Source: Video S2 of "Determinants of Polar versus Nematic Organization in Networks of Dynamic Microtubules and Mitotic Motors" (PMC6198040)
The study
The authors mix purified proteins, with no cells, to test how crosslinking mitotic motors and growing microtubules arrange themselves, varying protein concentrations and microtubule growth, alongside computer simulations.

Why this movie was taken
It is one condition in a series varying tubulin and motor concentrations at a fixed CAMSAP3-C concentration. Human kinesin-5 KIF11, a motor that crosslinks microtubules and walks to their plus-ends, is tagged with mGFP (green, 27 nM). Pig brain tubulin (10 μM, lower than in the standard mix) is partly labelled with a far-red dye (magenta), showing microtubules and also unpolymerised tubulin. mCherry-CAMSAP3-C (500 nM, colour not shown) promotes microtubule formation and blocks minus-end growth. Warming to 33°C starts nucleation. Single merged panel, spinning disc confocal, 20x objective, in a passivated flow chamber. The printed clock is min:s, from 04:00 to 64:00; 46 frames, about 80 s apart if evenly spaced. Scale bar 100 µm.

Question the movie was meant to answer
How are microtubules and KIF11 distributed at this tubulin concentration, and does their arrangement change over the hour?

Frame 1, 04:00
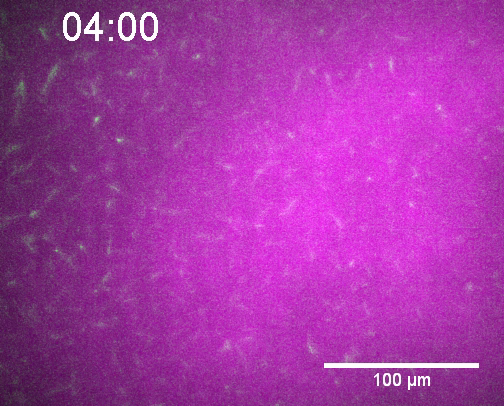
This is a purified mixture in which only a few proteins decide the architecture. Tubulin polymerises into polar microtubules, CAMSAP3-C promotes their formation and blocks minus-end growth, so they lengthen from their plus ends. KIF11 is a tetramer with motor pairs at both ends. It can therefore bridge two microtubules and walk toward both plus ends, sliding antiparallel pairs apart and holding parallel ones together. In general, motors that reach and dwell at plus ends before growth carries those ends away can gather them into polar asters, whereas faster growth or slower motors favour sliding and nematic bundles. Lowering tubulin to 10 μM should slow growth and limit polymer, so the test is which side of that balance this mix falls on.

Four minutes in, the system is sparse and unorganised. KIF11 already marks scattered spots and short streaks, up to roughly 20 µm long and pointing in many directions, so some microtubules have formed and bound motor. They are probably small bundles, though single filaments cannot be excluded at this magnification. Tubulin remains mostly a diffuse haze, consistent with a large unpolymerised pool; its broad gradient probably reflects uneven illumination. No asters or connected network are visible, and filament polarity cannot be read.

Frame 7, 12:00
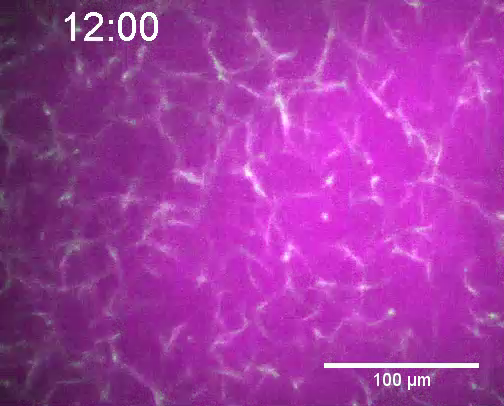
Microtubule growth and KIF11 crosslinking have turned scattered seeds into a loose, branched network. Streaks first multiply and lengthen, some reaching about 50 µm by 06:40. They then thicken and join, and from 10:40 branched bundles span much of the field. Bundles now carry strong tubulin signal along with KIF11, so each probably contains many filaments, while the remaining haze suggests plenty of unpolymerised tubulin.

Between 06:40 and 09:20 several streaks carry a KIF11-rich spot at one end or where two meet in a V. This fits motors walking to plus ends and gathering them, an early polar tendency, although overlapping filaments would also look brighter and polarity is not labelled. From 06:40 to 10:40 many streaks travel the same way at roughly 90-100 nm/s while changing neighbours; such common motion is more likely bulk flow than motor transport. By 12:00 the shared motion has slowed to about 60 nm/s and most bundles keep their neighbours, as expected once links join them. There are no clear radial asters and no shared alignment, so the polar-versus-nematic outcome is still open.

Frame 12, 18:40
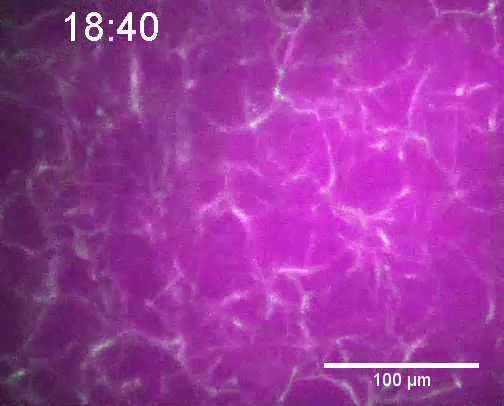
KIF11 and the growing microtubules are now remodelling a linked network rather than building one. By 14:40 curved bundles join end to end and branch into open loops tens of micrometres across. Several junctions can be followed through the interval: one KIF11-rich node in the upper middle persists while shifting about 22 µm, and a bundle below it moves about 20 µm. Nearly all of this is shared, because the network as a whole moves about 18 µm the same way, roughly 45 nm/s. The motors' own work is better seen in the links between nodes, which bend, break and re-form as the loops change shape.

One bundle holds a KIF11-rich end nearly in place from 14:40 to 16:00, then can no longer be identified. This fits plus-end accumulation, but polarity remains unlabelled. At 17:20 bundles converge into a star-like junction right of centre, still present at 18:40, yet they continue into neighbouring branches, so it is not a clear, isolated aster. Many fine strands were still visible at 17:20, so the wider gaps at 18:40 are not good evidence of coarsening; movie compression smooths that frame. Strong diffuse tubulin haze remains, and no shared alignment has appeared.

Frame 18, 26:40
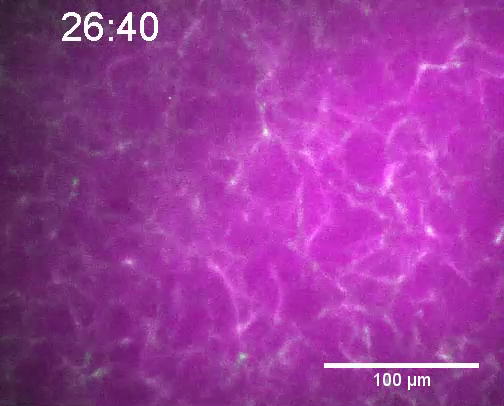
The linked network lurches across the field and then settles, without turning into asters or aligned bundles. The star-like junction right of centre loses its shape by 21:20, when a diagonal bundle with a KIF11-rich knot at its upper end occupies the region. Between 21:20 and 24:00 the whole network moves one way at about 160-180 nm/s, and the knot covers roughly 40 µm from 20:00. KIF11 slides antiparallel microtubules at only about 27 nm/s (PMC10987665), and the motion is shared by every tracked region, so bulk flow or drift is the likeliest carrier. It is not uniform: speed rises from about 110-145 nm/s at the left edge to 230 nm/s at the right, and the network shortens along one axis by 1-1.6% per 80 s. Motor contraction or a gradient in the flow could cause that.

After 24:00 the motion stops and slightly reverses, at about 30 nm/s and most on the right, which could be elastic recoil or a change of flow. A large loop on the right opens and distorts by 26:40. Bundles elsewhere look fainter, especially on the left. Bleaching is unlikely, since the haze in both channels barely changes, so disassembly or movement out of focus remain. KIF11-rich junctions still suggest local plus-end gathering, without proving polarity.

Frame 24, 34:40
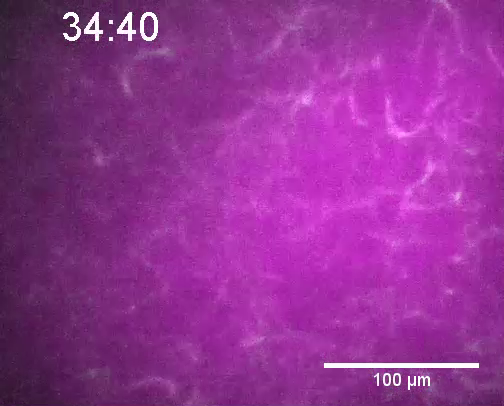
The crosslinked network is now being slowly stretched, behaving as a persistent, connected material. The KIF11-rich node at the upper middle survives from 26:40 to 33:20 and creeps about 10 µm, roughly 25 nm/s. A thick bundle to its right bends and moves about 14 µm. This belongs to a field-wide pattern: average creep rises from about 12 nm/s at the left edge to 30 nm/s at the right, so the network lengthens by 0.3-1% per 80 s. Sliding within bundles, a pull from outside the field or non-uniform flow could each do this. The node keeps its KIF11 signal while surrounding bundles fade, which fits motors retained where filament ends meet, though overlap remains possible.

Many bundles fade from 29:20, while small KIF11-rich clusters become clearer left of centre. Then, within 80 s, the node disappears, about 70% of the visible bundle length is lost and different curved bundles, including a U-shaped one, occupy the upper right. Together with a drop in haze, such a field-wide replacement fits a jump in focal depth better than motor rewiring, so sparse bundles at 34:40 cannot be read as disassembly. There is still no clear aster or shared alignment.

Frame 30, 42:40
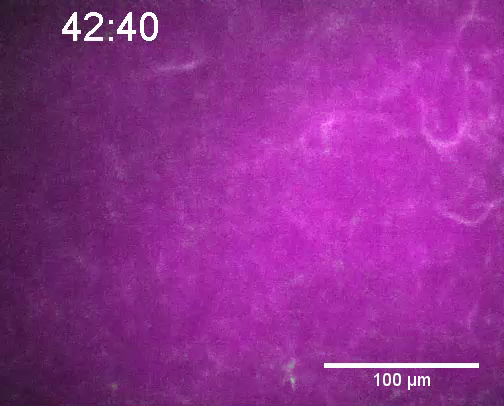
The KIF11-crosslinked bundles keep creeping as a coherent material that is being steadily stretched. The U-shaped bundle survives the whole interval, moving about 26 µm to the right (roughly 55 nm/s), while the bright node to its left moves about 23 µm and a small cluster on the far left only a few micrometres by 38:40. These are samples of one gradient: rightward creep rises from about 16 nm/s at the left of the field to 47 nm/s at the right, so the network lengthens by about 1% every 80 s. Drift alone would move everything equally. Motor-driven extension, a pull from network outside the field, or a gradient in flow could produce the stretch, and this movie cannot separate them. The U's right arm becomes more upright and its opening narrows by 38:40, probably through pulling by linked bundles, although rotation in depth could look similar.

A short bundle below the U becomes a longer curved one by 42:40, through growth, joining or entry into focus. Many other bundles fade, and a small KIF11-rich cluster with little visible tubulin contrast appears near the bottom. KIF11 haze falls by only a few percent, so bleaching explains little of the fading; defocus could, so net disassembly is unproven. Neither asters nor shared alignment has emerged.

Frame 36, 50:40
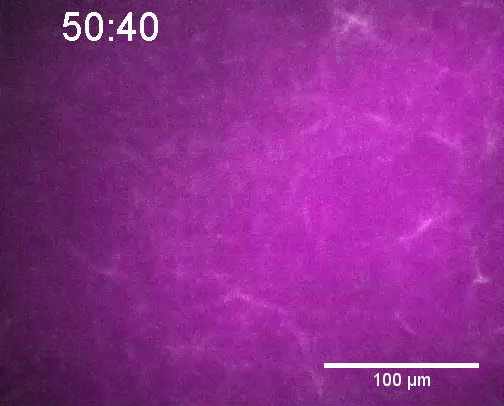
The KIF11-linked bundles remain a slowly deforming network, with some local gathering but no large-scale order. Until 45:20 the U-shaped bundle, the node to its left and the bottom KIF11-rich cluster all shift about 5–10 µm to the right, so most of that movement is probably shared drift. By 46:40 the node and cluster vanish and other bundles appear, while the U stays near its place as a branched V. This points to a change of focal depth, not disassembly within 80 s, and suggests the network extends in depth.

Movement is then small. The V's arms fade or part, probably as links loosen or bundles leave focus. The KIF11-rich bundle near the top sharpens into a peak with diverging arms by 49:20, and a curved bundle at the lower right becomes a compact three-pronged junction. Both could reflect motors drawing plus ends together, but polarity is unlabelled and neither is an isolated aster. Diffuse tubulin persists.

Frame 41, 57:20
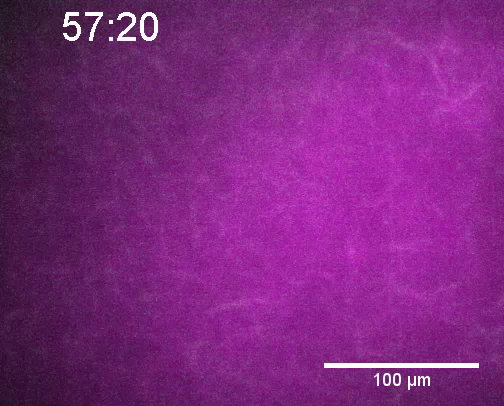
The KIF11-linked network keeps stretching and locally rewiring, with no sign that it is resolving into isolated asters or aligned bundles. Until 53:20 the peaked bundle near the top, the diagonal bundle at right and the three-pronged junction all creep the same way, roughly 6-9 µm (about 40-55 nm/s), while the lower-centre bundle moves about 4 µm and its end opens into a small loop. Across the field, creep rises from about 5 nm/s on the left to 35 nm/s on the right, so continued stretching of about 1% per 80 s accounts for much of the difference, rather than shared drift. By 52:00 the three-pronged junction has drawn into a compact, KIF11-rich spot, which leaves at the field edge after 54:40. That is the clearest local gathering here, although better focus could add to its brightness.

By 54:40 the diagonal bundle and several neighbours have largely faded, while knots replace the loop and new curved strands appear. A change in focal depth again explains this better than rapid disassembly, although the top bundle stays traceable. Its right arm continues into a descending strand that already touches an oblique bundle by 56:00 and still does at 57:20, with a modest KIF11 spot at the contact. Motor zippering or plus-end capture could join them, but overlap in depth is possible. The final dimming of both bundles and haze suggests an illumination or focus change rather than polymer loss.

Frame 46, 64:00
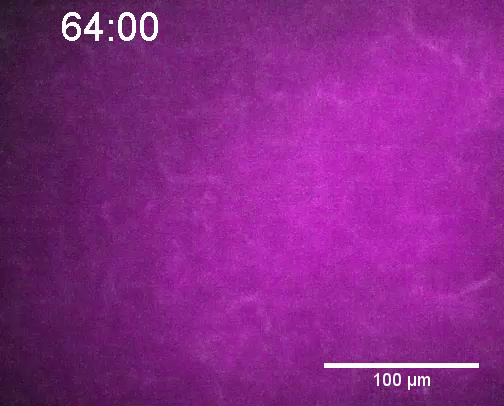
The KIF11-linked microtubules end the hour as a weakly visible, still-stretching network, neither clear asters nor aligned bundles. The strand that seemed to meet the oblique bundle at upper right fades by 58:40, while that bundle keeps a brighter spot. They may have parted or lain at different depths, so lasting zippering or capture is not supported. The oblique bundle then moves about 14 µm toward the nearby field edge by 62:40, roughly 60 nm/s, and is no longer clear at 64:00, probably because it drifts out of view or focus.

A bundle at lower right shifts the same way by about 17 µm, whereas the lower-centre bundle barely moves and ends as a small arch. This is the same gradient as before, creep rising toward the right to nearly 40 nm/s, so the material is still lengthening by about 1% per 80 s. The tubulin haze brightens again after 58:40, so the earlier dimming was mostly not bleaching. Its persistence is consistent with a substantial unpolymerised pool, and limited polymer with transient KIF11 links may gather ends locally without achieving large-scale order.

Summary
KIF11 crosslinks microtubules and walks toward their plus ends, while CAMSAP3-C promotes their formation and blocks minus-end growth. Order should depend on whether motors gather plus ends or mainly slide and bundle filaments. At 04:00 the mix holds only scattered, KIF11-marked streaks pointing in many directions. These multiply and lengthen by 06:40, and from 10:40 they form branched bundles. By 17:20-18:40 a connected network of curved bundles and KIF11-rich junctions spans the field, including one transient star-like junction. Between 21:20 and 24:00 the whole network is carried one way at 160-180 nm/s, far above KIF11 sliding speed (about 27 nm/s, PMC10987665), then stops and slightly reverses. From then on it creeps faster on one side than the other, lengthening by up to about 1% per 80 s, about a quarter in total by 64:00. Visible bundles thin out from about 29:20, abrupt replacements near 34:40 and 46:40 probably reflect changes in focal depth, and only faint bundles are visible at 64:00. Tubulin haze persists throughout, consistent with a substantial unpolymerised pool.

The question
The movie answers this partly. The arrangement clearly changes, from isolated, KIF11-marked streaks (04:00) to a branched network with KIF11 along bundles and enriched at some junctions (10:40-18:40), then to few, faint bundles (34:40, 50:40, 64:00). No frame shows stable, isolated asters or long-range alignment, so at 10 μM tubulin I see a disordered network with local convergence. It lies between two companion movies: the high-tubulin mix, which makes thick, locally aligned, curving bundles, and another in the reduced-tubulin series, which makes isolated asters with bright KIF11 cores. In a related taxane-nucleated system, KIF11 at 10 μM tubulin formed contractile networks and asters (PMC9388136), so the KIF11-rich ends and nodes here may be incomplete polarity sorting; polarity is unlabelled. Bleaching does not explain most of the late loss: KIF11 haze dims by a similar 25-30% in all three movies, yet both companions still show strong structures at the end. Disassembly and movement out of the imaged plane remain possible.

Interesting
1. The connected network is temporary in the imaged plane, prominent at 18:40 but sparse by 34:40. KIF11 contrast ends near a fifth of its peak, too large a loss for bleaching or for thinning by a quarter's stretch. It could have contracted in depth, settled, partly depolymerised or left focus. Confidence is high that visible bundles decline, low about why. Z-stacks through the chamber and pelleted-polymer measurements would separate these.

2. The network shortens along one axis from 18:40 to 24:00, then lengthens along it until the end. Confidence is high in the gradient, low in its cause: motor-driven extension, a pull from contracting network outside the field, and non-uniform flow all fit. Tracer beads would report flow, a wider field would show the far ends, and the KIF11 inhibitor ispinesib or ATP depletion would test motor dependence.

3. KIF11 stands out on early streaks, whereas later bundles look richer in tubulin relative to motor. Most of the fall comes before 12:00, when KIF11 haze is steady, so bleaching is not the reason. A fixed 27 nM motor pool may be diluted over growing polymer, leaving fewer motors per filament to gather ends. Confidence is low to moderate, since display scaling and colour compression could contribute. Calibrated two-channel intensities and KIF11 titration would test it.

